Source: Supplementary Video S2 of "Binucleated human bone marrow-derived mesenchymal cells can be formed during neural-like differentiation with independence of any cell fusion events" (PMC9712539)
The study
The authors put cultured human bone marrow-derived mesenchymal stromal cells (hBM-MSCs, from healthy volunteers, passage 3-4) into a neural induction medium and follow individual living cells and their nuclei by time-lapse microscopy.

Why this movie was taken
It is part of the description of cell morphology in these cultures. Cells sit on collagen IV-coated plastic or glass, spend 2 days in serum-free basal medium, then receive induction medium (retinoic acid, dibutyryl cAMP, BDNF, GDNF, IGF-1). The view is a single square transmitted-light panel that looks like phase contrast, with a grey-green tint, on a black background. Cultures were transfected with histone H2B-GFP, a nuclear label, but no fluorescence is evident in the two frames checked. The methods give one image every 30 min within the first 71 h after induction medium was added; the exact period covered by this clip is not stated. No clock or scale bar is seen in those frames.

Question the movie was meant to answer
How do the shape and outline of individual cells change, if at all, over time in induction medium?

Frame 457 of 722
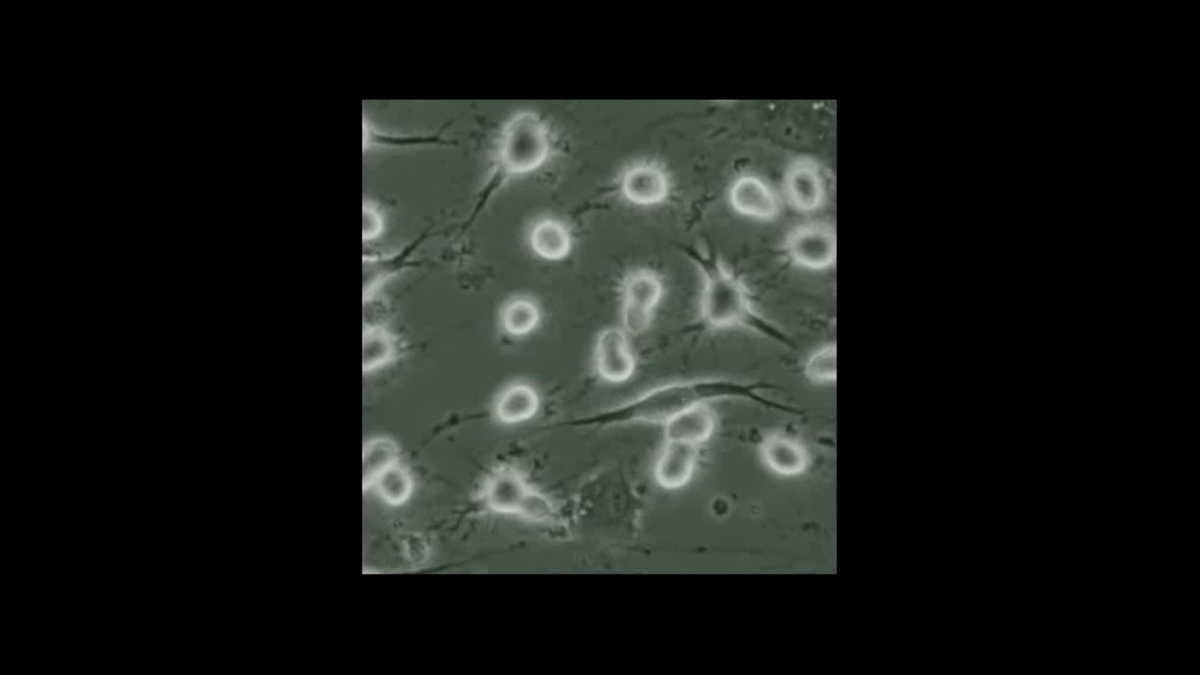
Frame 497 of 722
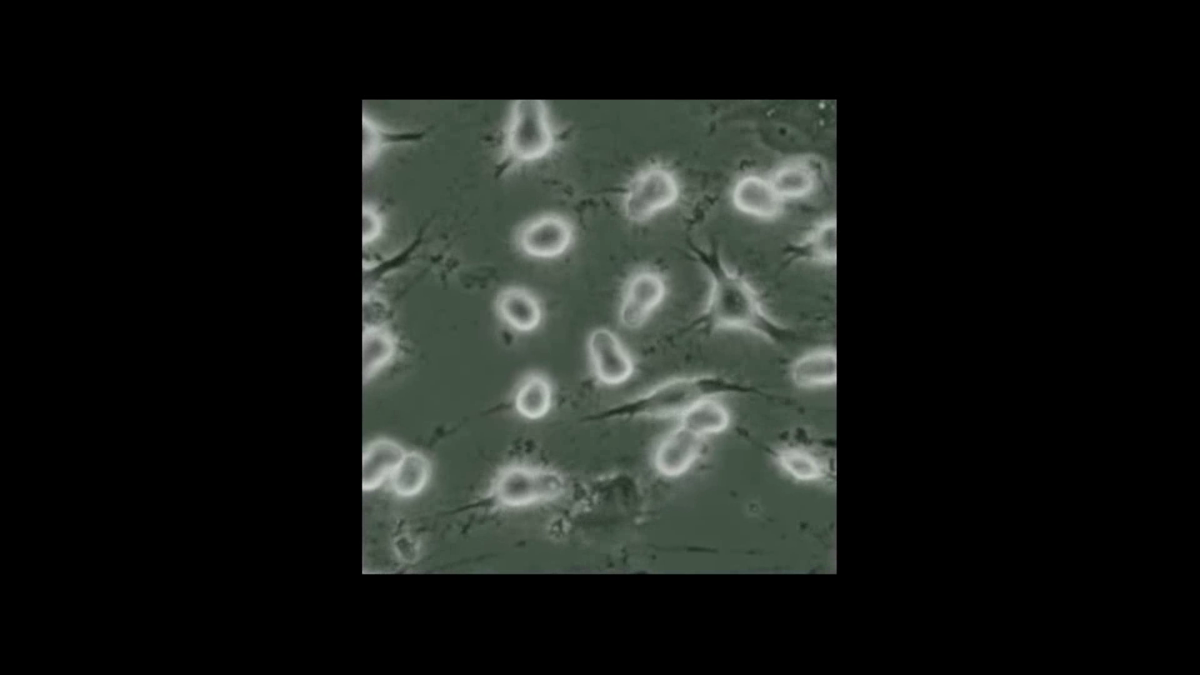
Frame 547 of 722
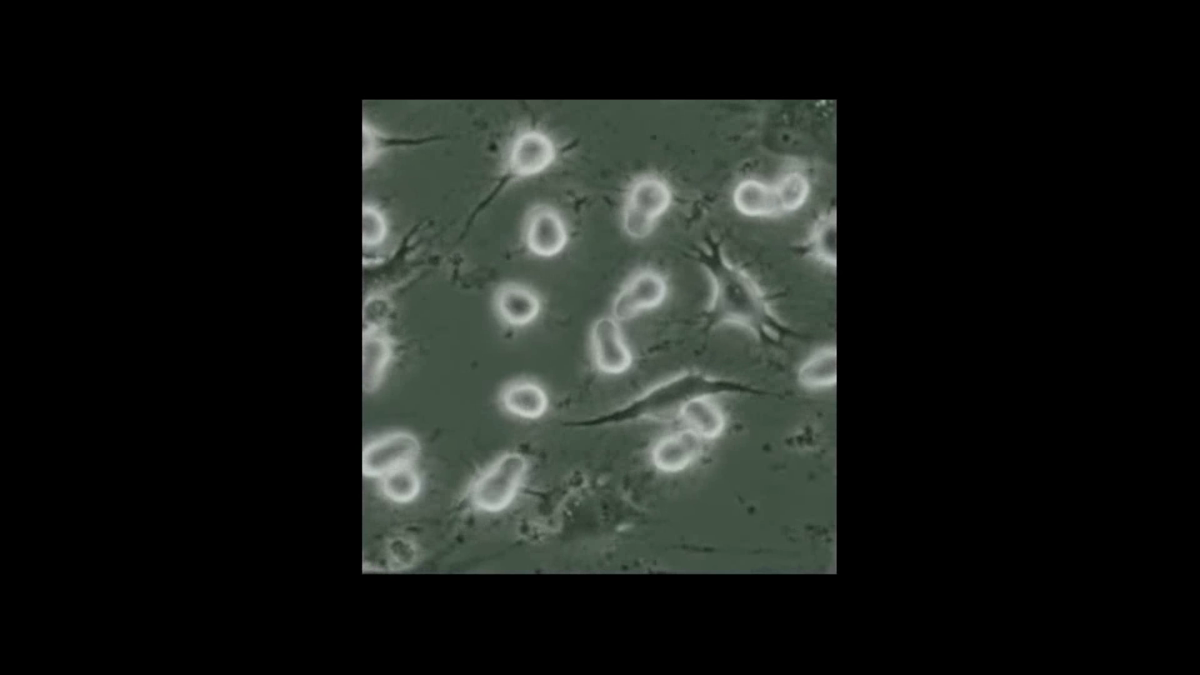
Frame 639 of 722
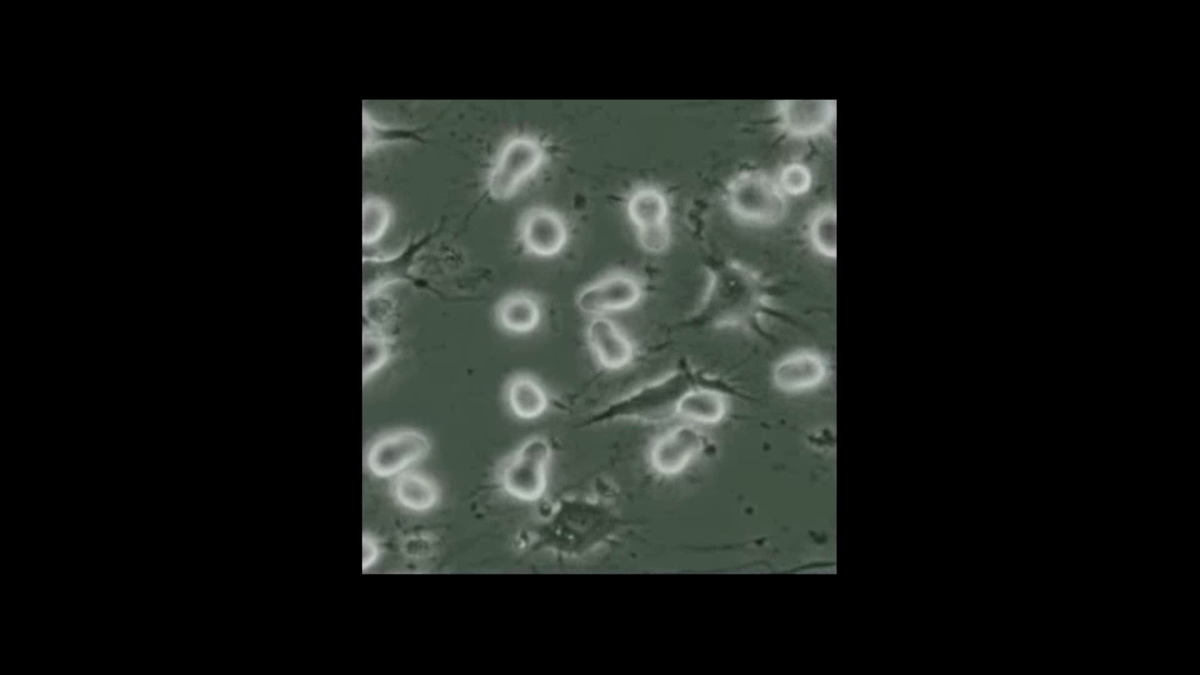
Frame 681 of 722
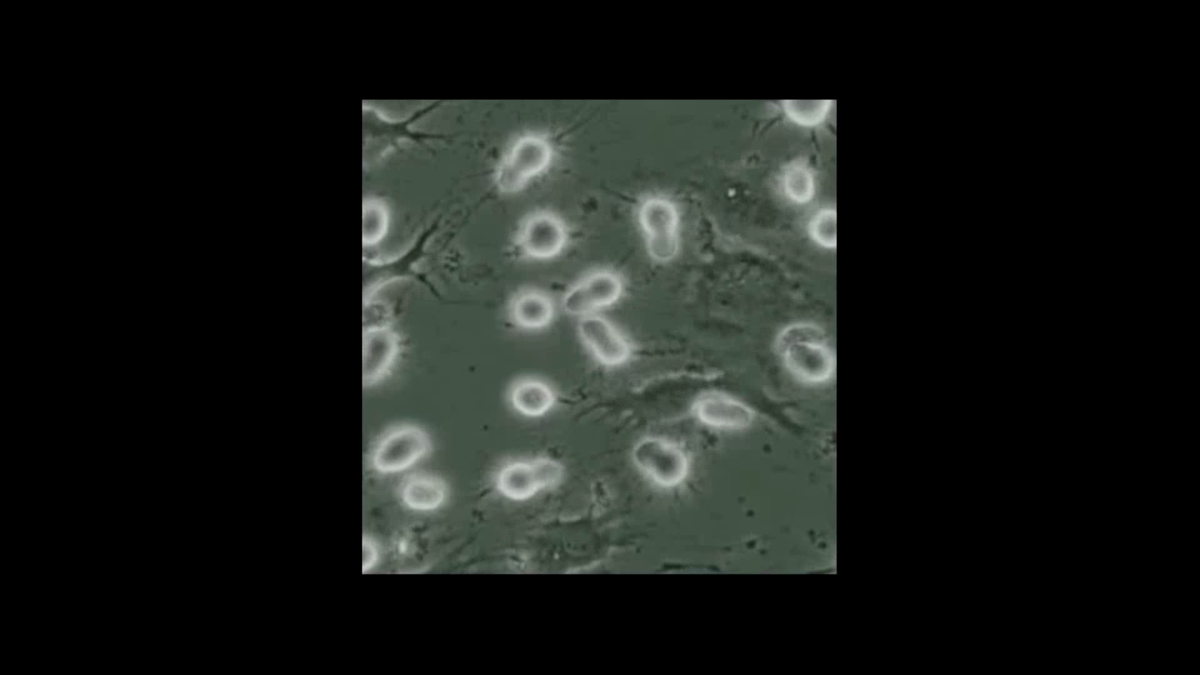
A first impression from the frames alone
Lobes of neighbouring cells repeatedly meet tip to tip and then stay near each other. Seen: around frame 430 the middle cell's downward lobe meets the lower cell's upward lobe, and tip contact or close approach recurs through frame 553. They are apart at 573, after the middle cell swings its lobe sideways. From about 614 to 717 both lobes point to the left side and their tips converge in a V that holds through late frames. At 676 the middle cell's lobe also reaches the round cell on its left. Known: the study's labelled cells show the nucleus filling such lobes. Inference: lobe direction may be biased toward neighbours, so that the nuclei face each other across the contact, or one lobe may mechanically guide the other. Chance is possible in a crowded field. The notes treated this only as evidence about junctions.

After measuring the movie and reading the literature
Two cells' lobes meet repeatedly; aiming not shown
Two neighbouring rounded human stromal cells bring their lobes close together in 17 of 40 images measured over about 20 hours, but the tests I could run do not show that lobes aim at neighbours, and the same group already published nucleus-driven protrusions contacting other cells in 2024.

First, what is missing: no test here compares the number of lobe contacts with that of a simulated crowd, and phase contrast cannot show membrane contact or tip height. The cause of the meetings is therefore untested.

What is seen. In this movie human bone marrow stromal cells round up, and many carry a lobe that swings around the cell. In labelled cells of S7 the nucleus fills such lobes; in this movie that is inferred. The movie holds 87 distinct images. For the one pair in question, halo crests of the lobes lie within 10 px in 17 of 40 images, in separate bouts with clear gaps between. But both lobes point within 30 degrees of each other's body in only 2 of 40 images, and after frame 560 the middle cell's lobe points on average 62 degrees off its partner. The late V breaks at 663-671, when one lobe slides past the other, and re-forms by 721.

Are lobes aimed? Evidence is mixed and does not support it. Against: the pair's step-to-step turning is weakly correlated (0.21) and its mutual facing is lower than in every time-shifted pairing. In S1, about 124 elongated cells give a mean axis-to-neighbour angle of 44.8 degrees, 45 being chance; non-touching cells give 48.8, slightly turned away. For: in S2, 61 readings from eight cells lean toward the nearest neighbour (mean cosine 0.31 +/- 0.16), one cell in all seven of its readings; in S1 touching outlines align (30.7), which geometry and merged halos favour but adhesion could also cause. S1 measures axes, so it cannot tell toward from away.

In S7, one labelled pair has nuclei facing across the gap in eight consecutive images, about 4 h, then loses it; over the full record this is not unusual. S8 and S9 were seen only in overview, so how common such episodes are is unknown.

The text of the source paper that I read describes protrusions and their nuclei, not lobe meetings. Its Fig. 5 shows the S7 pair without remark; the Fig. S3 image was not opened. The same group's 2024 paper reports nuclear protrusions contacting other cells and nuclei interacting for hours, read as sensing. The phenomenon is published; what is left is a caution from these few counts: unaimed meetings in a crowded field are not excluded, and guidance after contact remains possible.

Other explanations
1. Nuclei sense neighbours and aim lobes at them (2024 authors; first reader). For: S2 mean cosine 0.31 +/- 0.16 over 8 cells, cell C, S7 pair, recurrent approach. Against: S1 overall 44.8 deg, non-touching 48.8; pair facing below all shifts; A turns 62 deg off B after 560. About 15%.
2. Adhesion or pushing after touching. For: S1 touching outlines align (31 cells); B tilts from 94 to 120 deg between 621 and 629, during close approach. Against: step correlation only 0.21 over 39 steps; tips part to 20-34 px repeatedly; the S1 alignment is partly expected from geometry and segmentation. No adhesion test possible. About 20%.
3. Halo overlap mistaken for contact. Cannot be excluded at any close approach; it limits the word contact, not the approach. Compatible with the others.
4. Drift or repeated frames as the cause: excluded for the pair; repeats only stretch apparent duration.
Remaining about 5%: other causes, such as matrix tracks.

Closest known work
PMC10848534 (Bueno et al., Stem Cell Res Ther 2024; opened, keyword passages only; figures not viewed). Same group, cells and protrusions. It states that nuclei generate protrusions "as they attempt to contact the cells around them", that nuclei of neighbouring cells interact for several hours (its Fig. 7, Movie S15), and that nuclei "somehow sense their surroundings". Same: lobes and nuclei of neighbours meeting for hours. Differs: no comparison of direction with chance in the passages I read. Left as new: only my numbers for one S2 pair, 8 S2 cells, one S7 pair and about 124 S1 cells, which do not establish aiming.
PMC6779744 (Lamin-A/C, MSC nuclear shape and protrusion): not opened, abstract opening only; concerns nuclear shape and protrusion.

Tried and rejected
Automatic watershed of S2 split the middle cell into body and lobe, so the pair was hand-seeded. The close-pair bias in S1 (39.1 deg under 25 px) came from touching outlines: 30.7, against 49.9 (CI 41.7-57.8) for close non-touching ones. Gear-like turning in S7 failed the step and shift tests. The S2 field readings were made by eye, 8 cells, about 5 px error (my estimate), one reader, not blind. The S1 segmentation misses cells (overlay) and was not scored against hand-drawn axes. The pair shift test keeps measured angles rather than full geometry. Crest separation along the tip line is less reliable when lobes lie side by side.

